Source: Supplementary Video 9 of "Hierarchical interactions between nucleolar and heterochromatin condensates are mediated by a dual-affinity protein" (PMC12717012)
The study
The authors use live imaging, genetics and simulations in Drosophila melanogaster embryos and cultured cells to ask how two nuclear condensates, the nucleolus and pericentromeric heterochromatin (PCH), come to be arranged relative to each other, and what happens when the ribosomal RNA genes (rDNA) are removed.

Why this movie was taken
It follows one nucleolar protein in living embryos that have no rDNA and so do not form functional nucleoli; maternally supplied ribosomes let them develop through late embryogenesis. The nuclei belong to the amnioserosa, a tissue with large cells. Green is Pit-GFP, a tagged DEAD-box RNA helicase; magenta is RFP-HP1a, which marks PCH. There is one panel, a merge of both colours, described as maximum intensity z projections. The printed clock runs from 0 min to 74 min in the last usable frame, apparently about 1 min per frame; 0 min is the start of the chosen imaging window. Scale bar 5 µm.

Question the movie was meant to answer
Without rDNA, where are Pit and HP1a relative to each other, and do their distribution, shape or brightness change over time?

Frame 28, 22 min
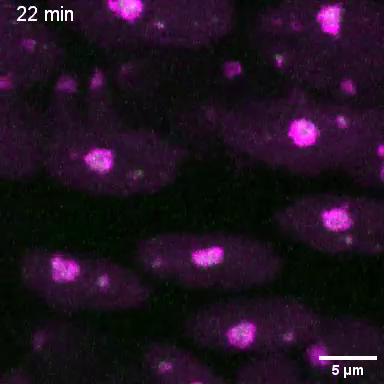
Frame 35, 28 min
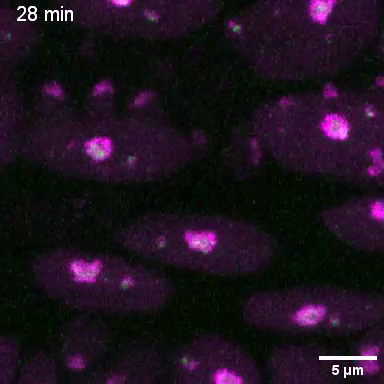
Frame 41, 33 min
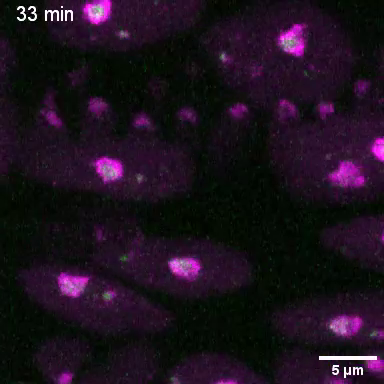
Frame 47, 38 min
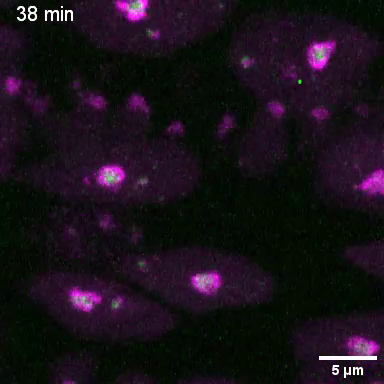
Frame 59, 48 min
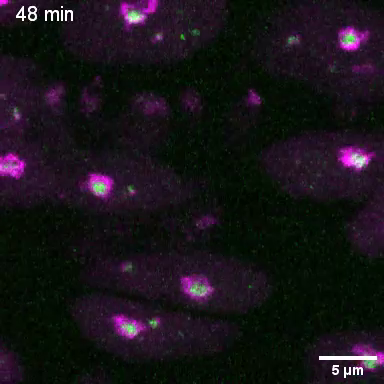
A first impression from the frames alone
Pit goes from a thin, even cover on PCH to a compact core within the HP1a territory, mostly by gathering Pit already there. Seen: Pit is weak and even over HP1a until about 22 min. It is patchy by 26-28 min and a compact core by 48-58 min. The earlier measurements in the notes put the peak at about threefold but the total at only about 1.7-fold, while Pit in the rest of PCH falls. Known: Pit is a ribosome-assembly helicase that is normally nucleolar. Inference: without pre-rRNA, Pit is a client of PCH that later crosses a local threshold and demixes from HP1a, instead of simply being recruited. A uniform client becoming an internal second phase is not predicted by the background.

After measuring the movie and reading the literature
Pit spreads, then condenses inside heterochromatin without rDNA
In fly nuclei without ribosomal RNA genes, the helicase Pit first mixes with heterochromatin and then, over about an hour, becomes a bright compact core inside it; the source paper already reports and plots this, and whether the core is built mainly from Pit already there cannot be settled from this movie.

The pattern is real, and the source paper already reports it. In amnioserosa nuclei lacking rDNA, Pit begins as a faint, even stain over the heterochromatin mass, turns uneven at about 28-38 min, and ends as a small bright core. I could follow three nuclei for most of the movie. In 3 of 3 the Pit peak rose about threefold, its area shrank by 40-54%, and its pixel correlation with HP1a fell. The share of Pit in the core rose clearly in only 2 of 3, and HP1a dipped beneath the core in only 2 of 3; the central nucleus shows no dip in projection, and its correlation partly recovered. The other two named nuclei could not be followed through.

Some early green may be colour bleed from HP1a, early HP1a is clipped and early frames are compressed. None of these would create a late compact core. In the companion Fib movie HP1a also opens a hole, but most Fib spots lie outside: strong HP1a surround for 20% of Fib spots against 77% of late Pit spots.

The paper says Pit initially mixed with HP1a but gradually separated from it, with a 2.5-fold rise, and cites this movie; Fig. 4c-f show single slices and plots from three embryos. The reviewer file states the same sequence, Fig. 7f draws it, and simulations place such a protein in the void. Demixing is inferred by the authors and by me. A threshold was not tested.

The reader's added claim is that the core forms mostly from Pit already there. The needed test, true amounts in 3D, cannot be run on projections. My substitute compared total Pit with a model that rearranges a fixed amount. The model allows gains of up to 1.42-fold. From 20-26 to 68-75 min, the central nucleus gained 1.32-1.47-fold, which fits redistribution; the middle one gained 1.48-2.03-fold, which does not; the lowest, with a neighbouring focus, is unreliable. Correcting for possible bleed raises every gain. In the two clean nuclei the late stage, after about 48 min, does look like redistribution: the total is about flat while the rest of PCH loses Pit. So the claim is partly right late, unproven overall, and the paper's own curves could fit near-conservation.

Verdict: confirmed, explained and published from this very movie. What is left is a small, unsettled question about the Pit budget, which needs the original stacks.

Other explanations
1. Redistribution of a fixed pool only: about 30%, as a rival for the source of Pit, not for demixing. For: central within the model range without bleed correction; late rest-of-PCH fall in 2 of 2 clean nuclei; the paper's curves nearly conserve mass if Pit is a sphere (2.5 x (1.15/1.9)^1.5 = 1.2, my arithmetic, values read off Fig. 4). Against: mid gains 1.5-2.0-fold, and its outer sum does not fall below its start (1.08-1.39).
2. Purely more Pit, with no concentration: about 5%. Against: area falls in 3 of 3 nuclei, core share rises in 2 of 3.
3. Projection overlap, Pit above or below PCH: about 3%. Against: single slices in Fig. 4c.
4. Display, clipping, compression or bleed: about 4%. Bleed and clipping do affect early totals, but not the late compact core.
5. PCH opens a hole first and Pit fills it: about 10%. Order not tested.

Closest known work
PMC12717012 (source, passages opened): same movie, same observation, same explanation; left as new is only a per-nucleus Pit budget, which is unsettled.
PMC10571612 (2023 preprint, passages opened): same amnioserosa series, about 2.5-fold rise, circularity and area plots, Pit puncta in the PCH void.
Falahati and Wieschaus: not found in the open collection, known only through the source: Pit-rich domains in cycle 14 -rDNA nuclei, temperature dependent.
PMC8096216 and PMC8942980 (not opened; openings only): rDNA and nucleolus condensates in other systems; no Pit or heterochromatin core in those openings.

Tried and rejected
Two tracking attempts failed; component linking worked. A check crashed on a missing module. My earlier reading that the rest of PCH stays level was dropped: from its 20-26 min (central) or 45-52 min (mid) value it falls by about a third to two fifths. Not possible here: true 3D amounts, FRAP, dose series, +rDNA siblings, Source Data tables. Order of hole and core not tested.

